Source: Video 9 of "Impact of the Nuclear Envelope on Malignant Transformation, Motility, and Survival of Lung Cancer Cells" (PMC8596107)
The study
The authors examine the permeability barrier of nuclear pore complexes (NPCs) in cancer cells and test what happens to the cells when small compounds, called NPC barrier breakers, are used to loosen it. They use 2D cultures and 3D spheroids.

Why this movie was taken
It is part of the 3D test. One spheroid, grown by the hanging-drop method from primary pancreatic cancer-derived cells of KPfC mice (mutant K-Ras and p53 in the pancreas), is embedded in a desmoplastic-like extracellular matrix of collagens, laminin and fibronectin. The medium contains 2% 1,6-hexanediol, a barrier breaker, added about 2 h before filming. Single panel, transmitted light, no fluorescent marker. The methods give one image per 5 min at 37 °C for 20 h; the printed clock here runs from 0 to 12 h. Scale bar 200 µm. The treatment is taken from the video number; no label in the frames confirms it, and a companion movie uses 1,2-trans-cyclohexanediol.

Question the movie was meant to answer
How do the spheroid and the surrounding matrix behave over time in the presence of the compound, and is there any mechanical interaction between them?

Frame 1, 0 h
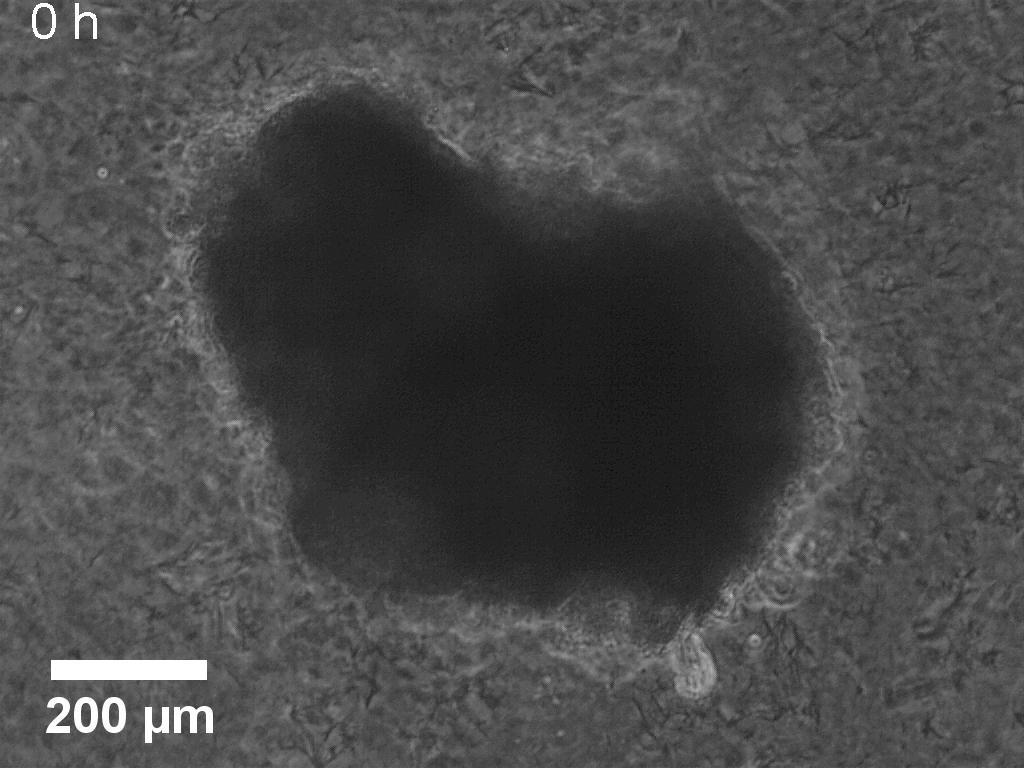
The system is a pancreatic tumour spheroid about 0.8 mm across, packed with K-Ras/p53-mutant cells and embedded in a collagen, laminin and fibronectin matrix that stands in for tumour stroma. In other spheroids of this kind, cells hold one another through cell-cell junctions and grip matrix through integrins. Actomyosin contraction then pulls fibres inward, and leading cells may migrate out along them.

The experiment asks whether this mechanical exchange survives 1,6-hexanediol. The compound weakens the hydrophobic contacts between FG-nucleoporins that seal the nuclear pore, but at 2% it can also dissolve other condensates and disturb membranes and enzymes, so any effect will not be specific to pores. The pores are not visible here; displacement of the matrix is the readable output.

After about 2 h of treatment, the spheroid is still a coherent, lobed mass, so thick that its core blocks the light. Its thin rim is irregular, with loosely packed, rounded material along the lower flank and a lobe roughly 80 µm long projecting into the gel, perhaps a cell cluster or a detaching fragment. The matrix shows short, scattered fibre bundles without obvious radial alignment, so there is no clear sign of strong earlier pulling. One frame cannot tell whether the cells are alive or contracting.

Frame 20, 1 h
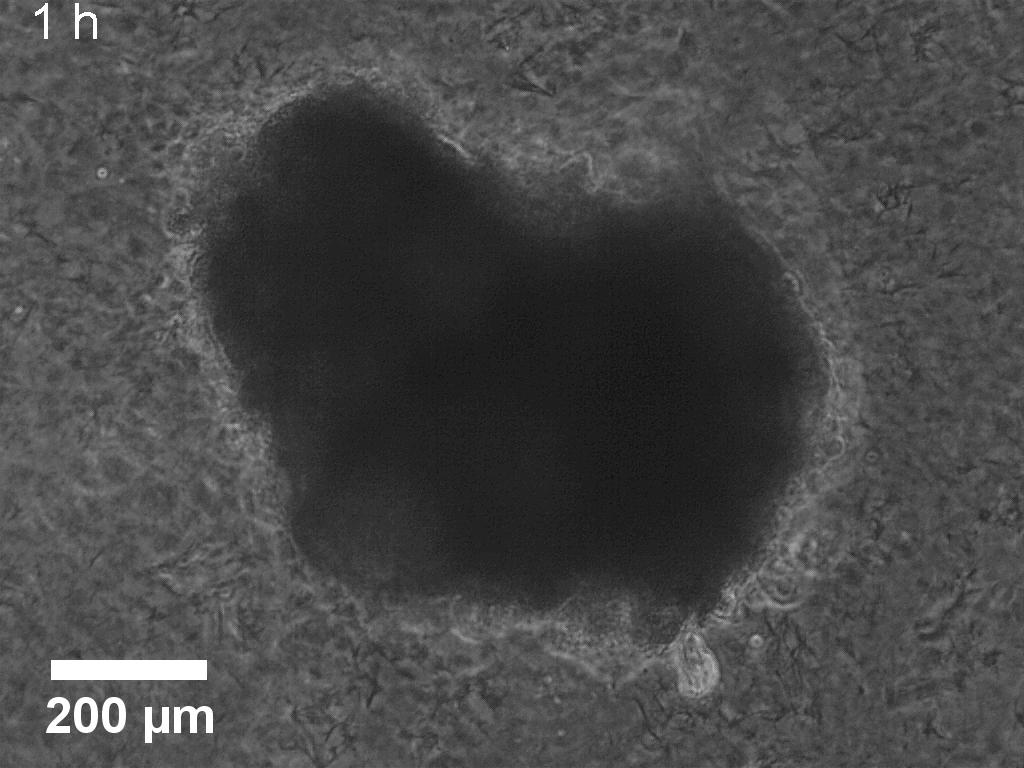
The spheroid and its matrix exchange almost no visible force over this hour. The cell mass keeps its lobed outline, and no cells leave the rim. The fibres and a small round body beside the lobe shift together by about 2-3 µm, outward and along the rim, while gel on the opposite flank hardly moves. Traction should draw fibres toward the tumour from all sides, so this one-sided creep does not look like pulling; because it is not uniform, it is not simple drift of the whole sample either. Relaxation or slight swelling of the gel is a possible cause.

The rim is not inert. On the flank beyond the lobe, a thin cell boundary curls into a hook around a rounded profile about 20 µm across, probably a surface cell rounding up or blebbing. The projecting lobe also smooths its uneven side toward a teardrop, but it neither lengthens nor breaks free. It could be a soft cell cluster rounding up or passive swelling, and it stays tethered through its neck, so the idea of a detaching fragment gains no support.

The quiet matrix fits weakened actomyosin contraction or integrin adhesion under the presumed hexanediol, possibly with cell death. One hour is short, though, and without an untreated spheroid in this movie, slow contraction cannot be excluded.

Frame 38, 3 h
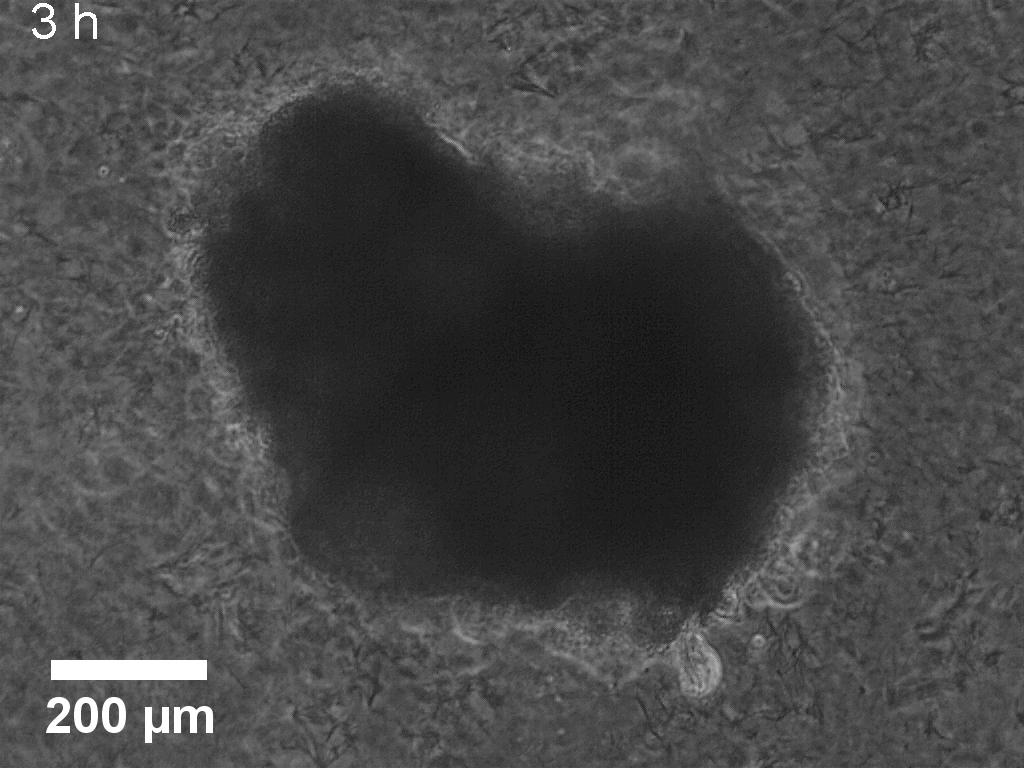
The tumour spheroid and its matrix remain without any clear mechanical exchange, now about 5 h into the presumed hexanediol exposure. The cell mass neither compacts nor spreads, no cells invade from its rim, and the nearby fibres keep their scattered orientations. Gel on the lobe's side creeps roughly another 2 µm away from the tumour, while gel on the opposite flank moves well under 1 µm on average. Traction would draw both inward, and drift would move both equally, so slow relaxation or swelling of the gel is a better guess than either.

On the flank beyond the lobe, the hooked boundary loses its curl and flattens into an angular edge, so surface cells there still change shape over tens of minutes. This could be active cortex or passive swelling and collapse.

The tethered lobe loses the remaining notch on its shoulder and becomes a smoother teardrop without lengthening. Slow rounding or slight swelling of a soft cell cluster could do this. Its neck holds, so some cohesion persists, but that does not show the cells are alive. Lost contractility, failed adhesion and cell death all still fit the quiet matrix.

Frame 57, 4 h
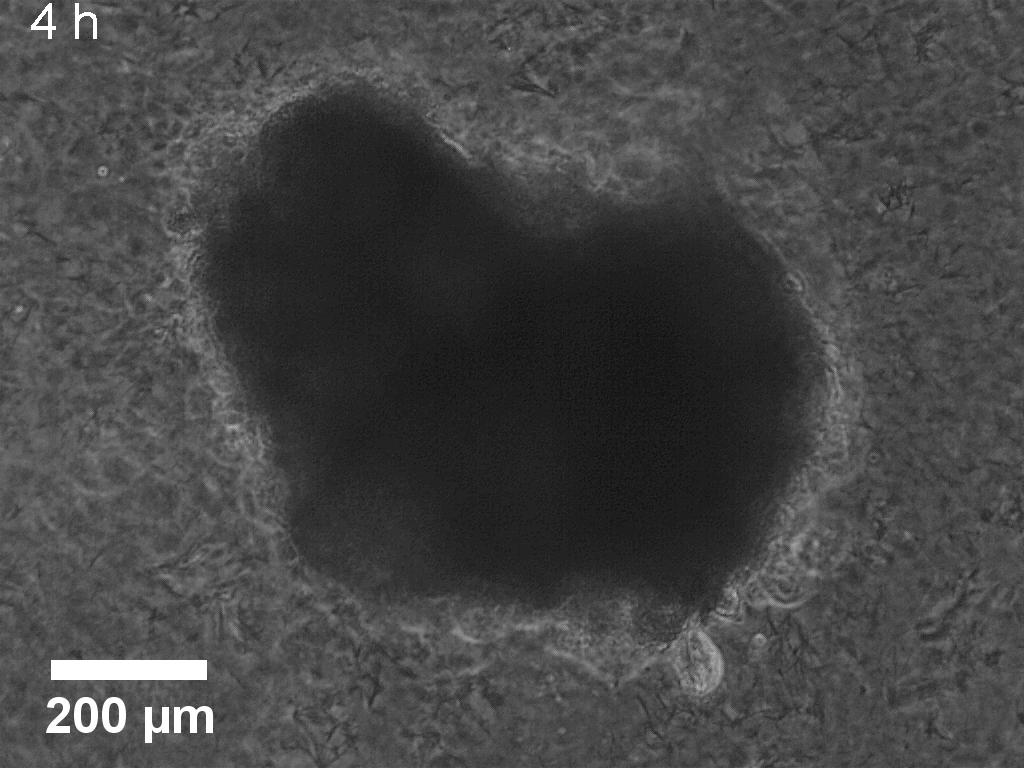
The tumour spheroid still exerts no traction that this movie can resolve, about 6 h into the presumed hexanediol exposure. Its outline neither contracts nor spreads, no cells leave the rim, and the fibres below it keep their scattered orientations instead of turning toward the tumour. Their shift of 1-2 µm is smaller than the earlier one-sided creep.

The tethered lobe broadens slightly at its shoulder without lengthening, while its neck holds, and its contents lose about a tenth of their contrast. Slow water entry through damaged membranes, or relaxation of a weakened actin cortex, could swell and dilute a cell cluster this way. However, small bodies in the gel also change contrast, so a focus shift may account for part of it. The lobe's slow rounding, with no protrusions or outward crawling, fits passive deformation better than migration, but cannot tell living, inhibited cells from dying ones.

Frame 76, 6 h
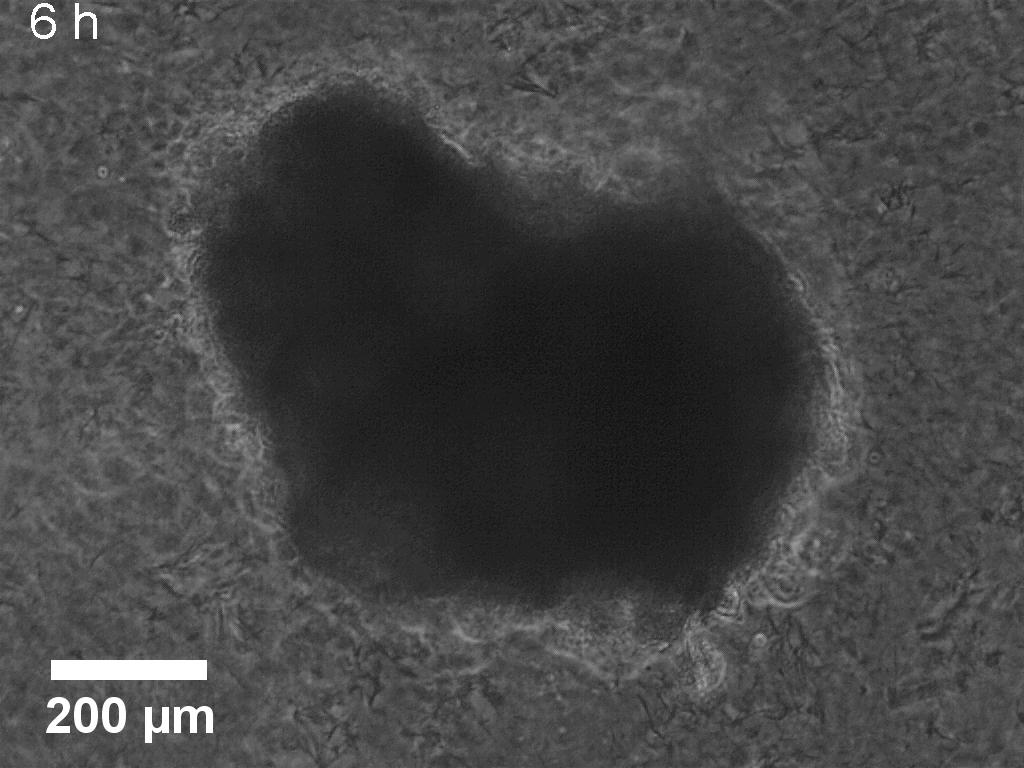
The projecting lobe suddenly fails late in this interval, just under 8 h into the presumed hexanediol exposure. It stays a smooth, taut teardrop past 5 h. Then it loses its sharp boundary and over a third of its contrast within about 10 min, most of it in a single 5 min step, leaving granular material and a faint arc of its far wall. The neighbouring small body and the fibres stay sharp, so a focus shift does not explain this.

Slow swelling followed by abrupt failure suggests a closed, fluid-filled compartment, perhaps a giant bleb or cyst-like cluster, that ruptured and lost its dense contents. This strengthens the earlier swelling reading, and the lobe was probably not a solid cell cluster simply rounding up. Membrane damage by the compound could be responsible, pointing to local cell death, but no viability marker confirms it.

The nearby fibres move no more than distant gel across the rupture, under half a micrometre, and do not realign, so the lobe was not visibly tensioning the gel. The main mass keeps its outline, with no invasion or compaction.

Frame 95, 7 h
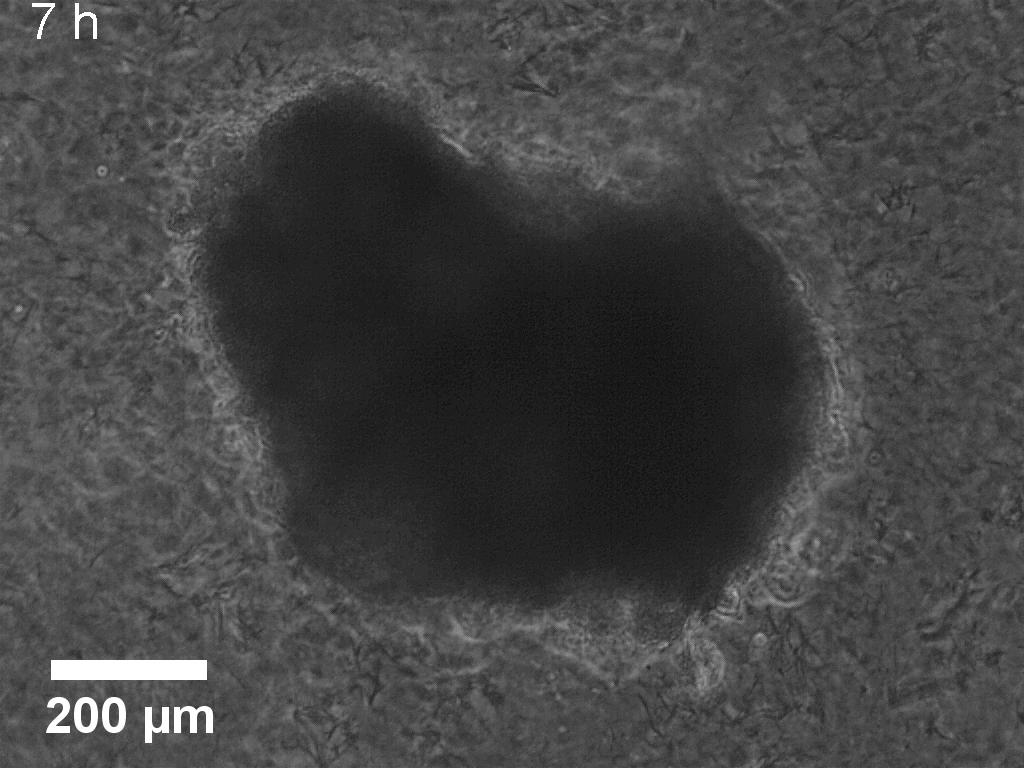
The ruptured lobe does not recover: its remnant settles into a shrunken, granular crescent, about 8 to 10 h into the presumed hexanediol exposure. The material beside the neck thins, while what remains gathers along the far wall, whose curved edge becomes easier to follow. The lobe neither refills nor regains its taut outline. This supports rupture of a closed compartment over a focus change, with leftover membrane and cell debris probably collapsing or settling now that nothing holds the wall under pressure. In living cells, a micrometre-scale bleb is retracted by a rebuilt actomyosin cortex in about 1-2 min [PMC4632591]; this lobe is far larger, so the comparison is loose, but the lack of any withdrawal fits a passive, perhaps dead, remnant.

No other part of the rim fails. The lobed mass holds its outline, although cell boundaries on the flank beyond the lobe keep shifting and straightening, so part of the surface is still changing. The fibres just beyond the remnant move only about 1 µm. The tumour still shows no resolvable pull on its matrix, but an intact outline does not show that its cells are alive.

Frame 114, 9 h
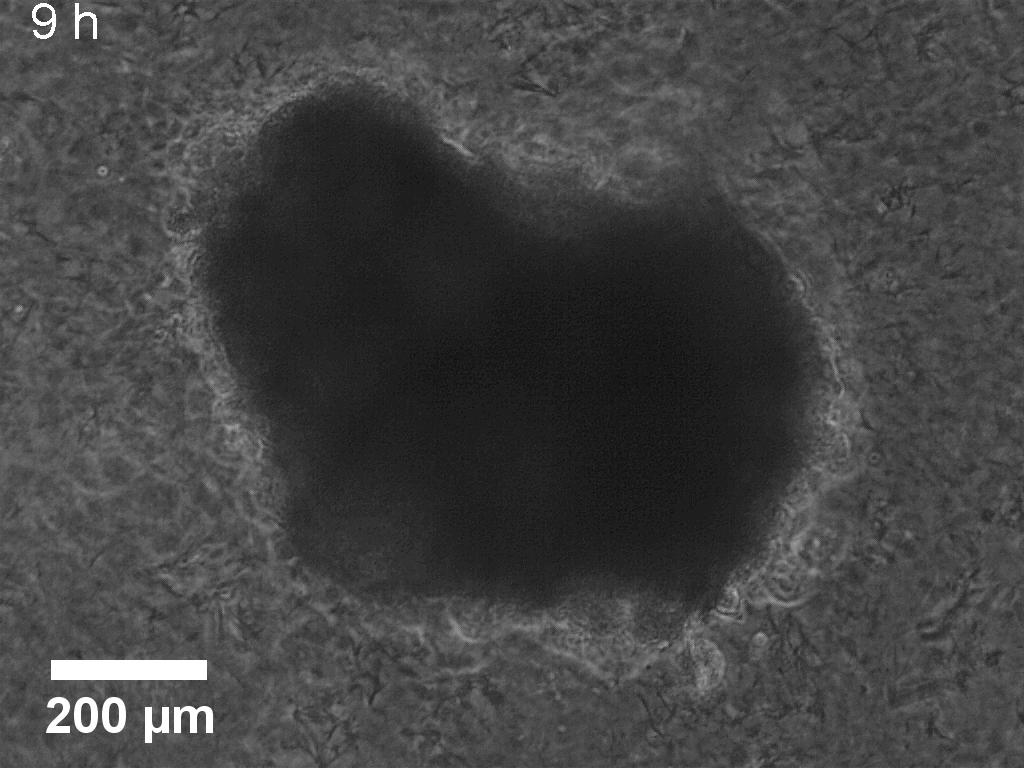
The tumour's matrix is close to static over this interval, about 11 h into the presumed hexanediol exposure, but its rim is not. The ruptured lobe has finished collapsing: its granular crescent keeps its size, curved far wall and attachment at the neck, and neither reseals, refills nor withdraws. Living cells would probably have retracted or remodelled such a remnant, so its persistence favours inert membrane and debris, perhaps held in place by the surrounding gel.

On the flank beyond the lobe, the rim's thin boundary sharpens into short segments, and from about 9 h dense, rounded material gathers between them and begins to bulge outward. The gel in front of it stays still and sharp, so this is not a focus change. It is probably the start of a second bleb or swelling cell cluster, driven by membrane damage, a weakened cortex or living contractile cells.

The fibres nearest the crescent shift by well under 1 µm, and no cells enter the gel. Compared with the brief early intervals, this long matrix silence makes merely slow traction less likely and fits a lasting loss of contraction or adhesion, or death. Unbroken cohesion of the mass does not decide between these, because dead cells can stay stuck together.

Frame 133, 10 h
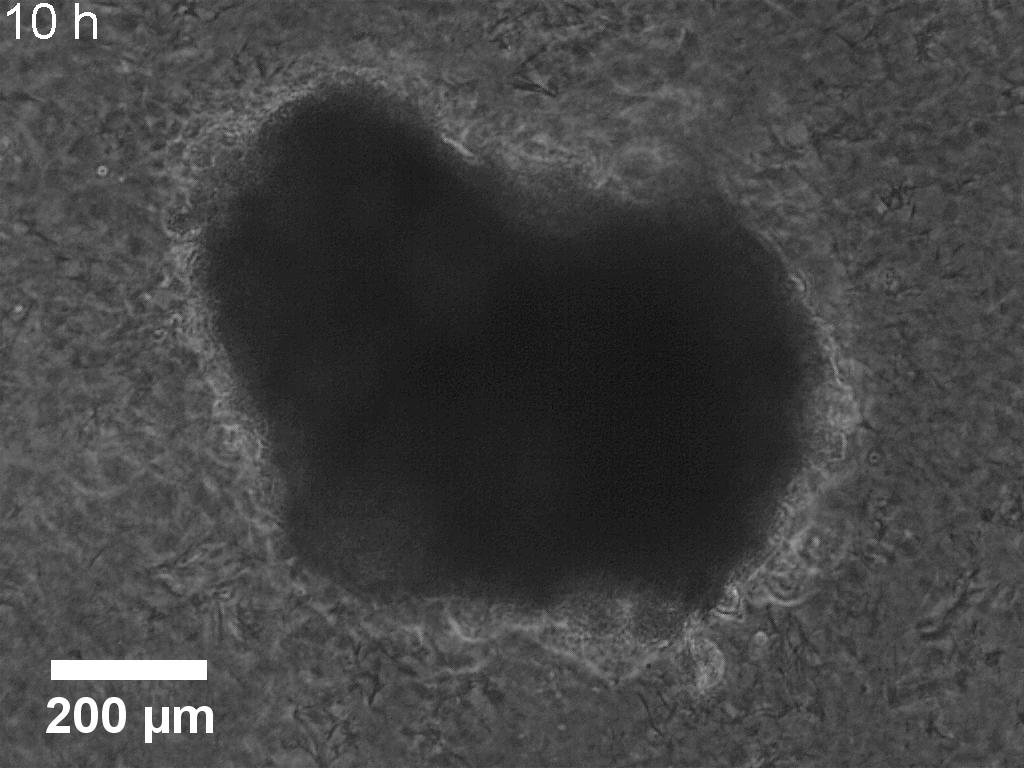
A second bulge swells from the tumour's rim, about 11 to 13 h into the presumed hexanediol exposure. On the flank beyond the ruptured lobe, the rounded material expands within roughly 15 min, soon after this interval begins, into a dense, rounded swelling about 60 µm along the rim and some 20 µm outward, and then holds its shape to 10 h. Its speed and rounded edge fit a bleb or swelling cell cluster rather than crawling. It could come from water entry through damaged membranes or a cortex detaching under pressure, so it could mark dying cells or living, blebbing ones. No cell leaves it to enter the gel.

The gel resists or simply does not feel this swelling: a fibre tip lying against the bulge moves less than half a micrometre and is neither pushed nor pulled. The bulge may be filling a slack gap or spreading mostly above or below this plane.

The first lobe's granular crescent keeps its curved far wall and its attachment at the neck, without resealing or being withdrawn, as expected of inert membrane and debris. Fibres below it move only about 1 µm. The tumour still transmits no resolvable force to its surroundings, and the movie cannot link this specifically to nuclear pores.

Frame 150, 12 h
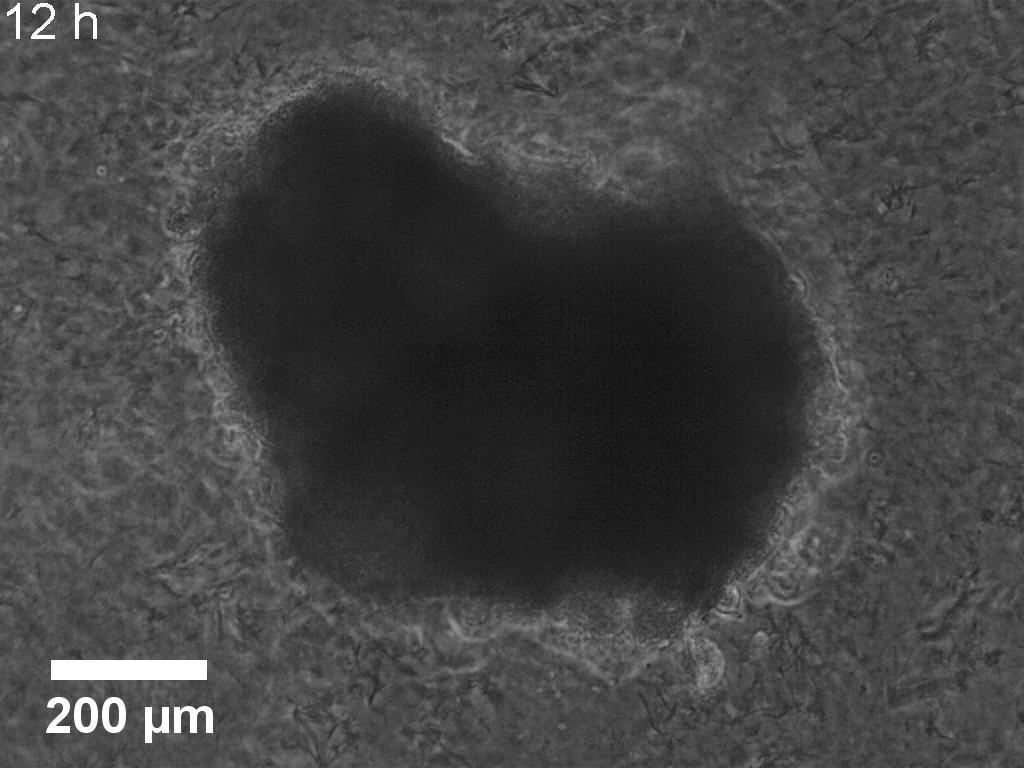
The rim's second bulge subsides as the movie ends, about 14 h into the presumed hexanediol exposure. After 11 h its dense contents fade over about half an hour to an hour and its edge becomes ragged, leaving patchy material behind a thin boundary. This is slower than the first lobe's sudden failure, so it fits gradual leakage or partial retraction better than a burst, and without a cortex or viability marker neither can be chosen. The first lobe's granular crescent is neither withdrawn nor refilled.

The matrix shows no matching response. The mass keeps its lobed outline, no cells enter the gel, and gel beside the bulge stays still as it subsides. Gel along the lower flank continues a very slow creep toward the tumour, about 1 µm in this interval. That is too little to call traction, and it is no stronger next to the rim.

Over 12 h the spheroid therefore neither clearly pulls its matrix inward nor invades it, although its surface keeps changing shape. Lost actomyosin contraction, failed integrin adhesion and partial or widespread death all remain possible. Separating them would need viability staining, compound washout and an untreated spheroid, and linking the silence to leaky nuclear pores would need a direct permeability readout.

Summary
A tumour spheroid normally trades force with its stroma: actomyosin pulls through integrins on collagen and fibronectin fibres, and the fibres guide invading cells. Here a K-Ras/p53-mutant pancreatic spheroid, about 2 h into presumed 1,6-hexanediol at clock 0, shows almost none of this. From 0 to 12 h the mass keeps its lobed outline, neither clearly compacting nor spreading, no cells invade, and the surrounding fibres stay scattered.

The rim is livelier than the matrix. A tethered lobe on the lower flank smooths to a taut teardrop by 3 h, then at about 5 h 50 min loses its boundary and dense contents within about 10 min; a granular crescent remains to 12 h. On the flank beyond it, cell boundaries curl and straighten throughout, and shortly after 9 h a second bulge about 60 µm wide swells within roughly 15 min, then fades after 11 h. This fits swelling, rupture and blebbing of surface cells. The matrix silence fits lost contraction, failed adhesion or death, and the movie cannot choose between them.

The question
The movie answers partly. With the presumed compound present, no active mechanical interaction is resolvable. Fibres do not turn toward the tumour or gather at its rim; gel shifts by about 3 µm on median and up to about 10 µm below the lobe over 12 h. Neither the lobe's rupture nor the second bulge moves neighbouring gel by more than about half a micrometre. In the paper's companion movie without compound, gel travels roughly 100-300 µm over the same clock time and converges on the tumour from both sides, while in the cyclohexanediol companion it moves only about 2 µm. That contrast supports loss of traction with treatment, although each condition is a single spheroid.

The movie alone does not show that the compound caused this. It has no pre-treatment frames and no viability or pore-permeability readout, and the treatment itself is unlabelled. Forces too small to move fibres, or acting out of focus, would also be missed.

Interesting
1. The lobe swells, then fails within about 10 min (before 6 h). It could be a giant bleb or fluid-filled cyst ruptured by membrane or cortex damage. I am fairly confident of rupture, but not of its cause. Membrane and actin labels, a dye such as propidium iodide, and raised medium osmolarity would test this.

2. The crescent persists to 12 h, whereas living cells retract small blebs within 1-2 min [PMC4632591], yet another patch of rim swells after 9 h and subsides after 11 h. The crescent is probably inert debris; the later bulge could be dying cells or living ones that still bleb without gripping the gel. The cyclohexanediol companion also shows rim vesicles that swell and vanish. I am confident of the events, not of viability. Live/dead staining, a myosin inhibitor and washout would separate the possibilities.

3. Gel on the lobe's side moves about 5 µm away from the tumour, mostly by 6 h, while the opposite side moves about 1 µm or less. From about 4 h, gel below the tumour also creeps 3-4 µm toward it, still going at 12 h, but no more strongly near the rim, unlike traction. Drift should be uniform, so the gel may be relaxing or swelling locally. My confidence is low, because focus or stage tilt could mimic it. Embedded beads tracked in 3D, with a cell-free gel given the same compound, would decide.

